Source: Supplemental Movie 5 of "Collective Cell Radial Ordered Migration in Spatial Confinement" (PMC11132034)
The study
The authors culture NIH3T3 mouse fibroblasts on micropatterned glass, where fibronectin-coated adhesive areas are surrounded by a non-adhesive PLL-PEG coating. They film the cells for days, track movement and cell density, and compare the films with a mechanical model.

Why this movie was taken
Other films in the paper use circular patterns; this one uses other outlines. Left, a square (side 300 µm, straight edges). Middle, an indented square (edges curving inward, radius of curvature 300 µm). Right, a peanut-like pattern of two overlapping circles (diameter 200 µm, overlap 7 µm). Cells were treated with mitomycin to block proliferation. The view is grey transmitted light (differential interference contrast microscope); nuclei were stained with Hoechst 33342, but no fluorescence colour is visible in the first and last frames. The printed clock runs from 00:00:00 to 60:00:00 (h:min:s), about 10 min per frame if evenly spaced. Scale bar 100 µm.

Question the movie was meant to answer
How do the positions and arrangement of confined cells change over time, if at all, in patterns of different shape?

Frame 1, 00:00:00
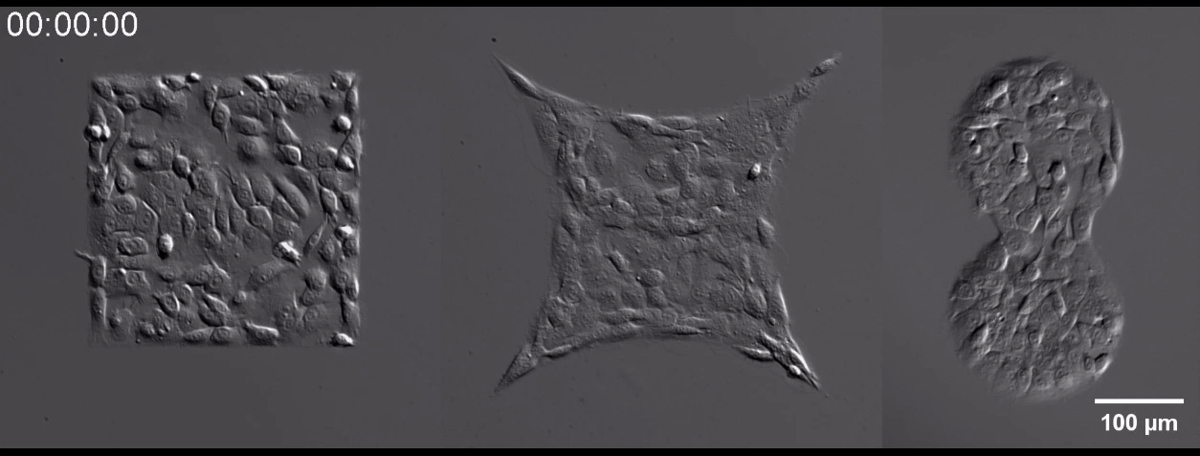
NIH3T3 fibroblasts hold on to fibronectin through integrins, which cluster into focal adhesions and link to contractile actomyosin. They crawl by pushing out actin-rich protrusions and pulling on these adhesions. PLL-PEG gives integrins nothing to grip, so each island's border works as a fence. Fibroblasts usually join each other only loosely, so crowding, mutual repulsion on contact, traction and alignment with neighbours or edges should decide where they settle. Mitomycin crosslinks DNA and blocks division, so later changes in local density should come mainly from movement, shape change or cell loss. The experiment asks whether straight, inward-curving or necked borders steer that rearrangement.

At the start, cells occupy all three islands and respect nearly all of the borders. In the square, many cells are still compact, some rounded and refractile near the sides, with flat areas between them; they may be incompletely spread, loosely attached or dying. In the indented square, the cells are flatter: spindle-shaped ones lie along the curved edges, and others stretch into the narrow corners, so the boundary already appears to orient them. In the peanut, cells are packed through both lobes and the neck, without obvious common alignment. None of the islands shows a clear central cluster yet.

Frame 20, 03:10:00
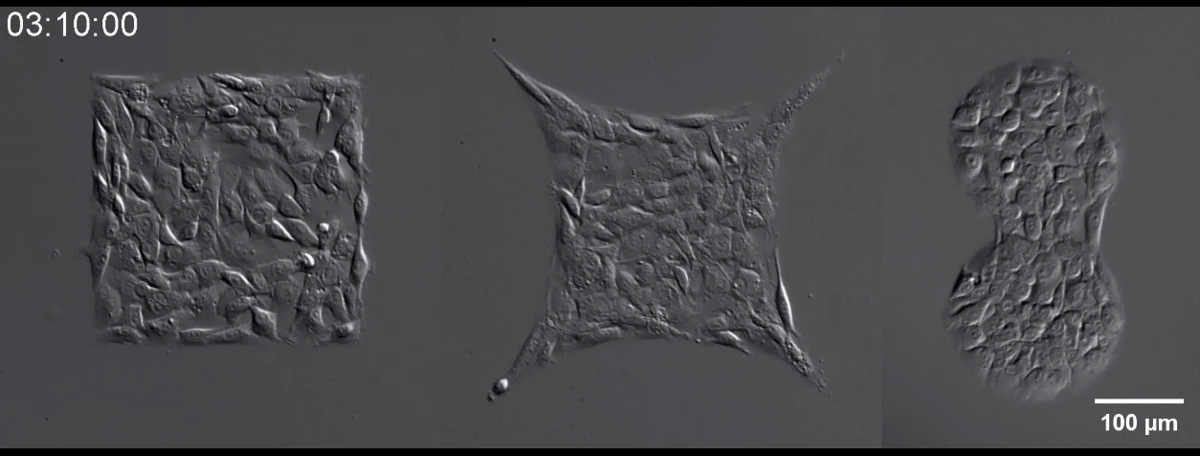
The fibroblasts are still spreading and exchanging neighbours, and no dense central cluster has formed. In the square, many compact cells along the sides flatten or lengthen, and spindle-shaped cells line the left and right borders by about two to three hours. This favours incomplete spreading for many of those cells, with new adhesions and actin-driven protrusion, as the earlier note allowed. A persistent refractile clump that shrinks is more likely dying cells or debris. A slanted band of aligned interior cells loosens late in the interval, and thinly covered patches shift but remain.

In the indented square, a cell moves into the lower-left tip and rounds up there, while the upper-right tip loses its distinct cell body, so narrow corners are not permanent traps.

The peanut stays crowded, its cells more polygonal. In its upper lobe a cell rounds up from about 01:30, is a touching pair by 02:10 and stays two cells to 03:10, which fits mitosis and cytokinesis, so mitomycin has not blocked every cell. A stretched cell spans the neck's right side. The neck, roughly 100 to 120 µm across, is wider than its designed outline, so contractile cells probably bridge the non-adhesive notch under tension.

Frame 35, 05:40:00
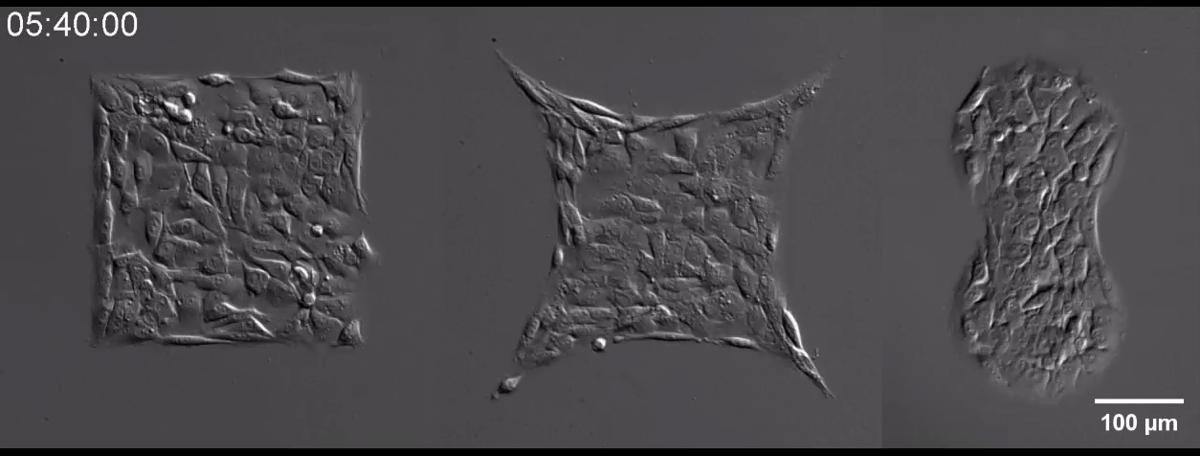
The fibroblasts keep rearranging without forming a central cluster and without a consistent drift toward the middle of the square, and several appear to divide despite mitomycin. In the square's right side and the peanut's lower lobe, a cell is round at 03:40, is a touching pair by 04:00 and is less refractile by 04:20. That speed fits mitotic rounding and cytokinesis better than death. Near the square's top, another cell is round at 05:20 and a touching pair from 05:30, beside a vacuolated, refractile body that is more likely a dying cell. Mitomycin mainly stops DNA replication, so cells already past S phase could have escaped.

Cells spread into the square's thinly covered upper interior, where several line up side by side. In the indented square, spindle cells form a more continuous rim along the upper and left edges, probably through contact guidance, while the rounded lower-left tip cell lengthens only around 05:40 as the sheet behind it thins.

The peanut changes most in order: its polygonal cells elongate from about 04:20, aligning obliquely through the neck, whose smooth sides fit tensile bridging.

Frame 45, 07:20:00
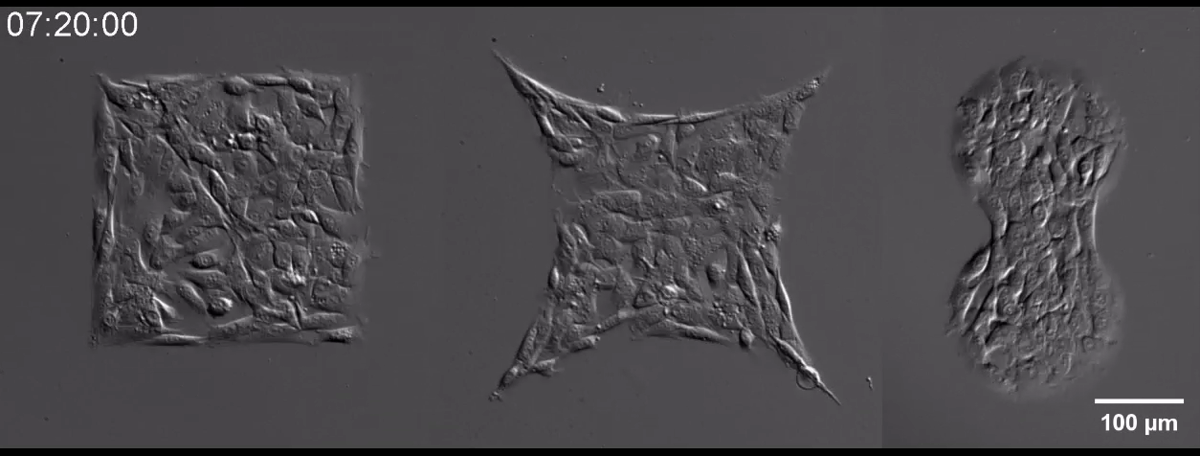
The fibroblasts are beginning to align with one another as well as with the borders. In the square, elongated interior cells link end to end from about 06:50, and by 07:20 form a slanted chain from the upper-left corner to the centre, leaving the area to its left thinly covered. Contact alignment and traction between neighbours probably draw them into line; the earlier slanted band loosened, so this one may also be temporary. There is still no compact central cluster.

In the indented square, an interior cell is round at 06:00, a touching pair at 06:10 and no longer refractile by 06:30, strengthening the case for escape from mitomycin. The left rim opens while spindle cells bundle along the lower-right edge, so edge guidance does not fix cells in place. The lower-left tip cell flattens at 06:30, is compact again at 06:50 to 07:00 and spreads once more by 07:20. It probably lets go and re-adheres repeatedly on the little fibronectin that the tip offers.

In the peanut, the left side of the neck becomes more indented, probably as bridging cells shorten or retract, and the oblique alignment weakens in the upper lobe.

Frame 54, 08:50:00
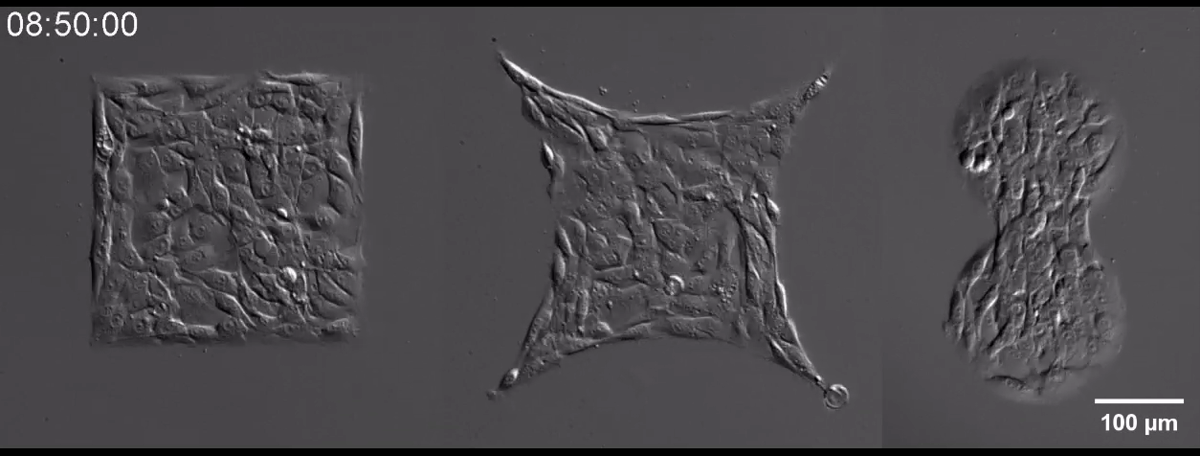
The fibroblasts keep forming and dissolving local alignments, and still no compact central cluster appears. In the square, the slanted chain loses its upper-left end by about 08:00, steepens, and by 08:50 has broken into a mesh of short links, confirming that it was temporary. Broad, flat cells spread into the thin area on its left, probably because open fibronectin lets their protrusions advance. A vacuolated cell near the upper-left corner shifts to the left border by 08:40, joining the spindle cells there.

In the indented square, spindle cells bundle into near-parallel columns along the lower-right edge, while the left rim thins until one elongated cell stands nearly alone. A smooth, rounded body reaches the lower-right tip by 08:00 and stays; it could be a large bleb or a swollen, dying cell.

In the peanut, cells align lengthwise through the neck and lower lobe around 08:00, then partly lose that order. An upper-lobe edge cell is round at 08:40 and two-lobed at 08:50, suggesting another division, though blebbing death remains possible.

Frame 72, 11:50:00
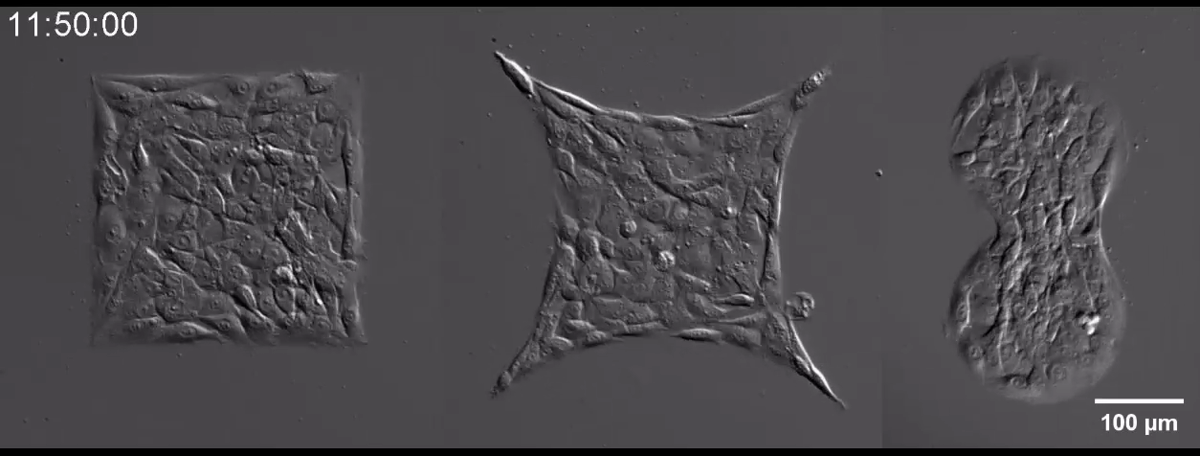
The square's fibroblasts are starting to leave the margin for the interior, although no compact cluster is visible yet. Their DIC texture moves toward the centre at about 2.5 µm/h, slow beside their total speed of about 11 µm/h, so a weak inward bias rides on mostly undirected crawling. The strongest relief, a sign of thick or crowded cells, now lies roughly 60 to 100 µm inside the border instead of near the rim, as broad cells flatten along the left side. On the right, a cell rounds at 10:10 and is a touching pair at 10:30, again fitting division.

The indented square shows no clear inward bias. Its near-parallel columns along the right edge loosen from about 09:50 and by 11:50 leave mainly a thin, taut-looking rim. Compact cells gather beside the lower-left border, and the lower-left tip cell keeps alternating between rounded and spread. A granular, refractile body in the lower interior persists for over two hours, favouring a dying cell or debris over mitosis. Another rounded body shifts up beside the lower-right arm, probably a loosely attached cell or bleb.

In the peanut, the upper-lobe rounded cell loses its refractility by 09:20, supporting division. Lengthwise order returns through the neck, then weakens from about 10:50; the left notch deepens, probably through contraction or retraction of bridging cells.

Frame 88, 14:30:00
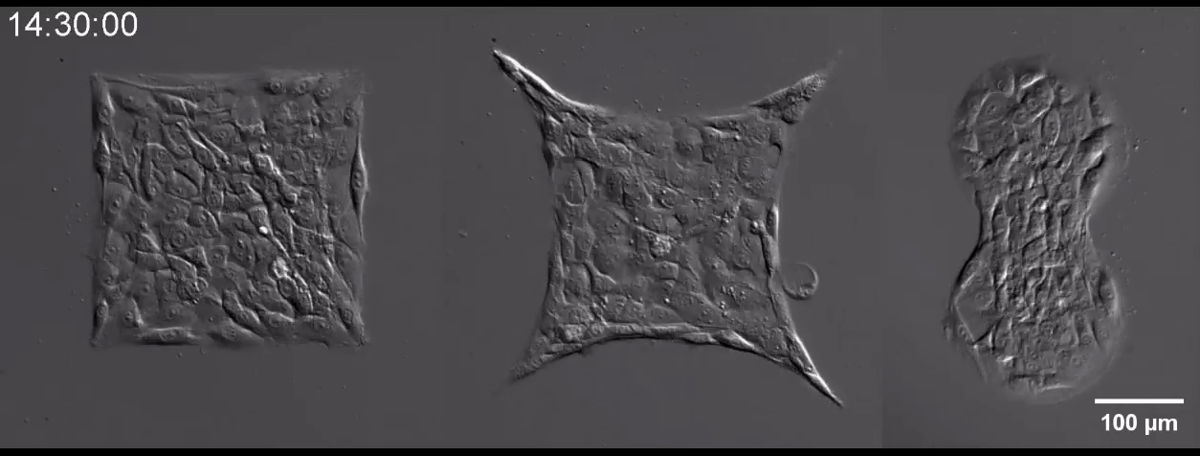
The square's fibroblasts keep drifting inward at about 2.5 µm/h while they draw into bands, so the margin thins before any compact cluster has formed. Elongated cells gather from about 12:40 into a slanted band running from the upper interior toward the lower right, with flat, broad cells beside it. Contact alignment probably shapes the band, while the inward bias supplies cells to the interior.

The indented square shows no net inward movement yet. Its upper rim loses its mid-edge spindle cells by 13:40 as the lower rim becomes a nearly continuous bundle. The lower-left tip cell, after several rounds of rounding and spreading, withdraws inward from about 13:10; the upper-right tip cell retracts by 14:30. Narrow tips probably offer too little adhesive area to hold a contractile cell. The granular body near the centre persists, and the sphere outside the right edge becomes smooth and clear, favouring dying cells.

In the peanut, refractile, two-lobed cells appear in the lower lobe at 11:50 and 12:40 and lose their refractility within 30 minutes, suggesting further divisions. Lengthwise alignment returns through the neck as the upper-lobe cells flatten.

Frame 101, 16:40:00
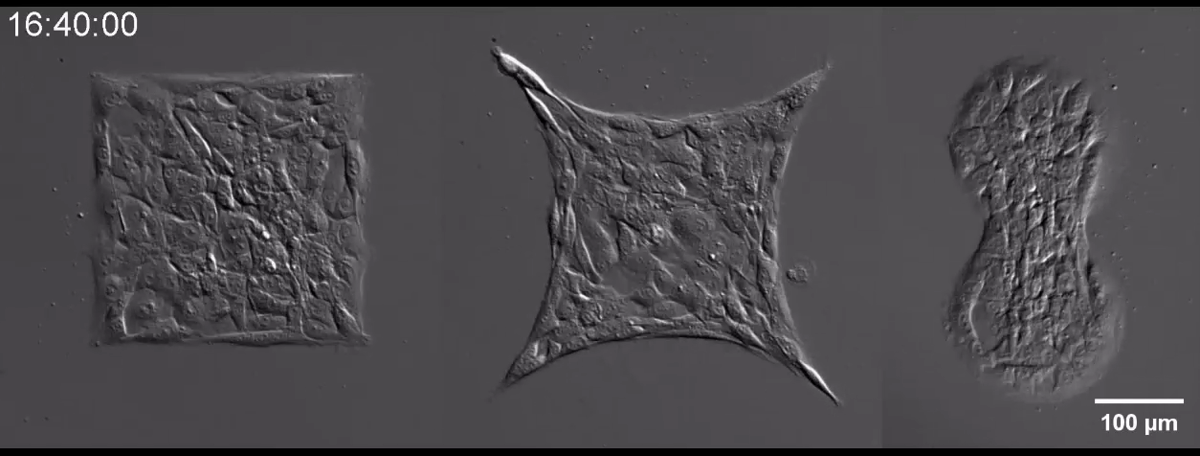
The fibroblasts are rebuilding their rims while alignments inside remain short-lived. In the indented square, spindle cells line up along the left rim from about 15:10 and form a several-cell bundle by 16:40, as the lower bundle thins. Contact guidance probably recruits cells to whichever edge has room, and cells show no reliable net movement toward the centre. A strand of elongated cells reaches inward from the right rim around 16:00, then breaks up by 16:40. Compact cells move back into the lower-left arm by 16:20, so withdrawal from tips is reversible. The sphere outside the right edge shrinks to a granular remnant, strengthening the case for a dying cell.

In the square, by contrast, cells still drift inward at about 2.6 µm/h, and the relief of thick or crowded cells is now strongest around the centre, without a distinct compact mass. The slanted band straightens until about 15:40, then fragments as broad cells flatten at lower left and the lower rim thins to a taut line.

In the peanut, cells keep their lengthwise order through the neck and into the lower lobe, whose margins flatten, hinting at crowding along the long axis. The upper lobe's lower-left edge pulls in, probably through contraction or detachment.

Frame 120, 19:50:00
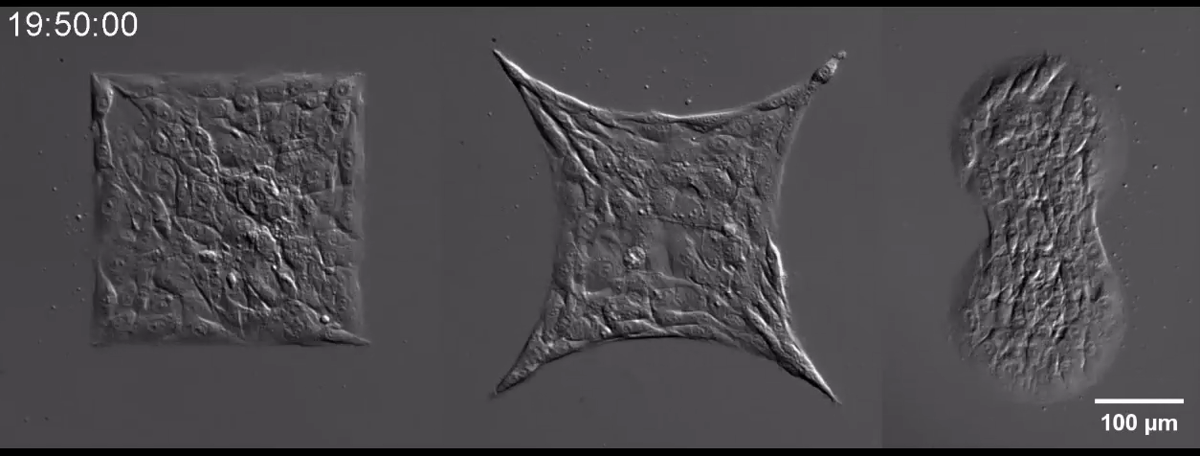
The fibroblasts are redistributing from edges into diagonal bands, and the square's interior crowding becomes visible. Its earlier band fragments, then compact cells gather from about 18:50 along the diagonal from the upper-left corner through the centre, while cells at lower left stay broad and flat. Cells between margin and centre have drifted inward for about ten hours, now at about 2 µm/h, so directed movement probably feeds this crowding while contact alignment sets its diagonal form. Previous bands dissolved, so this is not yet a stable cluster.

In the indented square, which still lacks that drift, the left rim bundle thins from about 18:20 and is largely gone by 19:50, as elongated cells fan inward from the upper-left arm. A spindle cell appears to slide down the right edge from 17:10, suggesting the border guides migration without anchoring cells. A cell re-enters the upper-right tip and becomes compact there. A second granular body near the right side persists from about 17:40, favouring death over mitosis.

In the peanut, lengthwise order breaks into shorter, compact cells through the neck and lobes beside flat margins, consistent with axial crowding, though focus may contribute.

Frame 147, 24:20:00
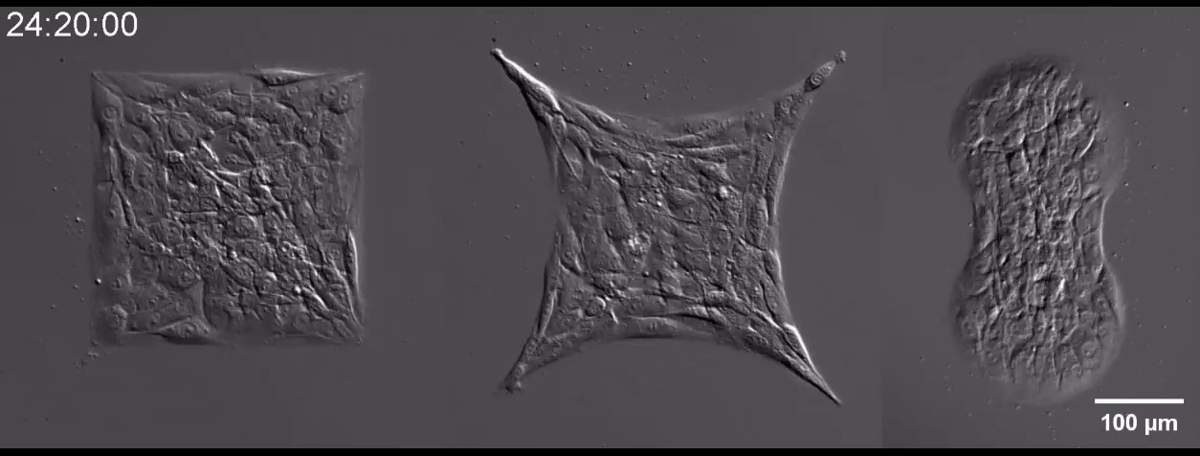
The square's fibroblasts now show the clearest interior crowding so far, and the indented square's cells begin to move inward together. In the square, the diagonal band persists to about 23:40, then broadens by 24:20 into a mass of compact cells from the centre toward the lower right. Flat cells occupy much of the margin, especially the lower-left corner. Inward movement of about 2.4 µm/h continues, so cells leaving the margin probably build the mass, while those left behind spread. At the left border a cell rounds by 20:40, is two-lobed at 21:00 and two separate bodies by 21:20 that flatten or elongate by about 22:20, favouring division over death.

In the indented square, cells between edges and centre acquire an inward bias of about 3 µm/h, which was absent earlier, and the thickest relief shifts from the edges toward the interior. The strand from the upper-left arm peaks near 20:40 and then disperses, while spindle cells stack along the upper and lower edges by 23:40. Both granular bodies persist and drift, which further favours dead cells or debris.

In the peanut, lengthwise order recovers as a crowded axial core with flat cells along the lobe margins, supporting real axial crowding over a focus effect. The neck widens to about 140 µm with nearly straight sides, probably as cells spread or bridge across the notches.

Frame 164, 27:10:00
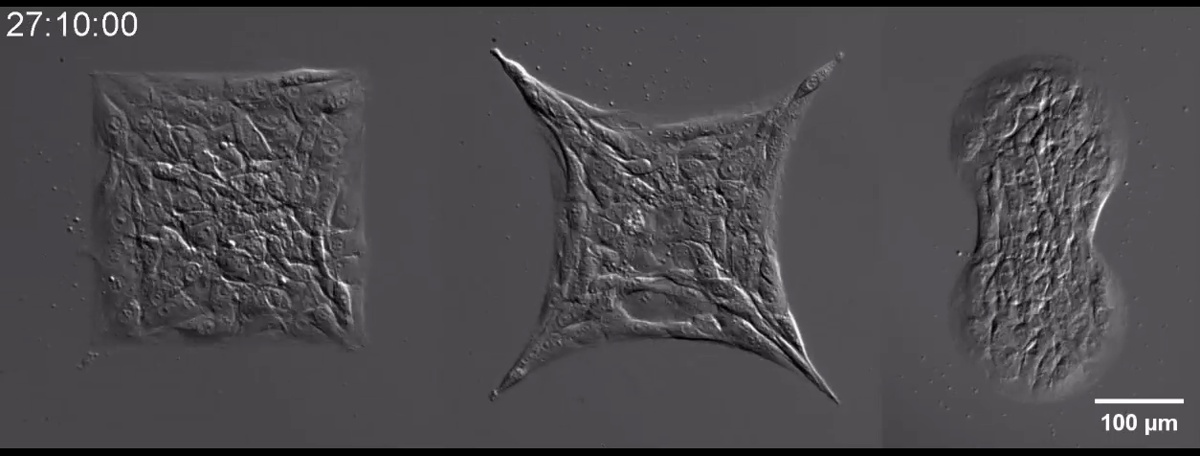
The square's fibroblasts are holding their interior crowding and beginning to sort into a compact core with a flatter rim. The mass seen at 24:20 does not disperse as earlier bands did: compact cells still fill the centre at 27:10, with a new oblique ridge through them from about 26:40. Spindle cells at the right border give way to a ridge set inward, with flat cells outside it. Cells between rim and centre still move inward at about 2.8 µm/h, although overall speed has dropped to about 7 µm/h from about 12 in the first hours. Inward migration therefore probably feeds the core as crowding slows it.

In the indented square, inward movement continues at a similar rate. Elongated cells link across the lower interior by 25:20, feeding into the lower-right arm. A smooth area opens beneath them by 26:40 and widens, either a very thin cell or a gap pulled open by tension. The upper-left strand rebuilds from about 26:10, so corners keep organising aligned cells.

In the peanut, the neck's right side forms a sharp notch at 25:20, then a taut edge, suggesting retraction and renewed bridging. The crowded core persists, but its cells are shorter and less aligned.

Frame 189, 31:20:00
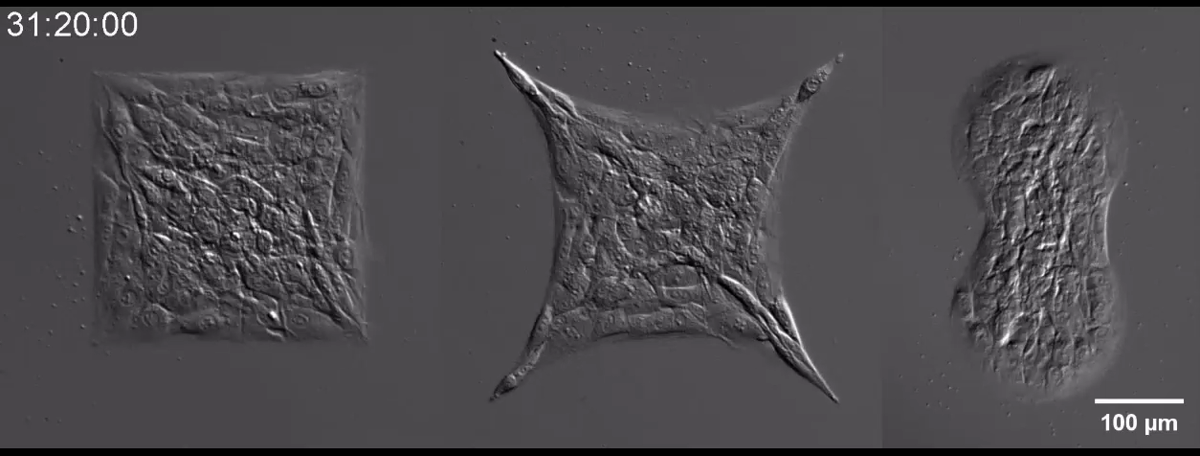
The fibroblasts are now sorting into a compact interior and a flatter margin in both squares. In the square, the oblique ridge breaks up but the crowding stays. By 31:20 compact cells fill the centre, bounded by elongated cells set in from the left and right borders, with broad, flat cells outside them. Inward movement slows to about 1.9 µm/h, as expected if the centre is filling, while the remaining rim cells probably spread on the fibronectin that others have left.

In the indented square, inward movement stays high, about 3.3 µm/h. The smooth area contains a visible nucleus by about 28:30 to 29:20, so a very thin cell occupies it, though one could also have spread into a gap. Flat cells then widen along the lower and upper edges, while compact cells collect around the upper-left to lower-right diagonal. Spindle cells tighten into a thick bundle in the lower-right arm, where the narrow geometry probably keeps them aligned.

In the peanut, the crowded core persists. The right side of the neck straightens into a taut edge as the left indents, suggesting continued remodelling of bridging cells.

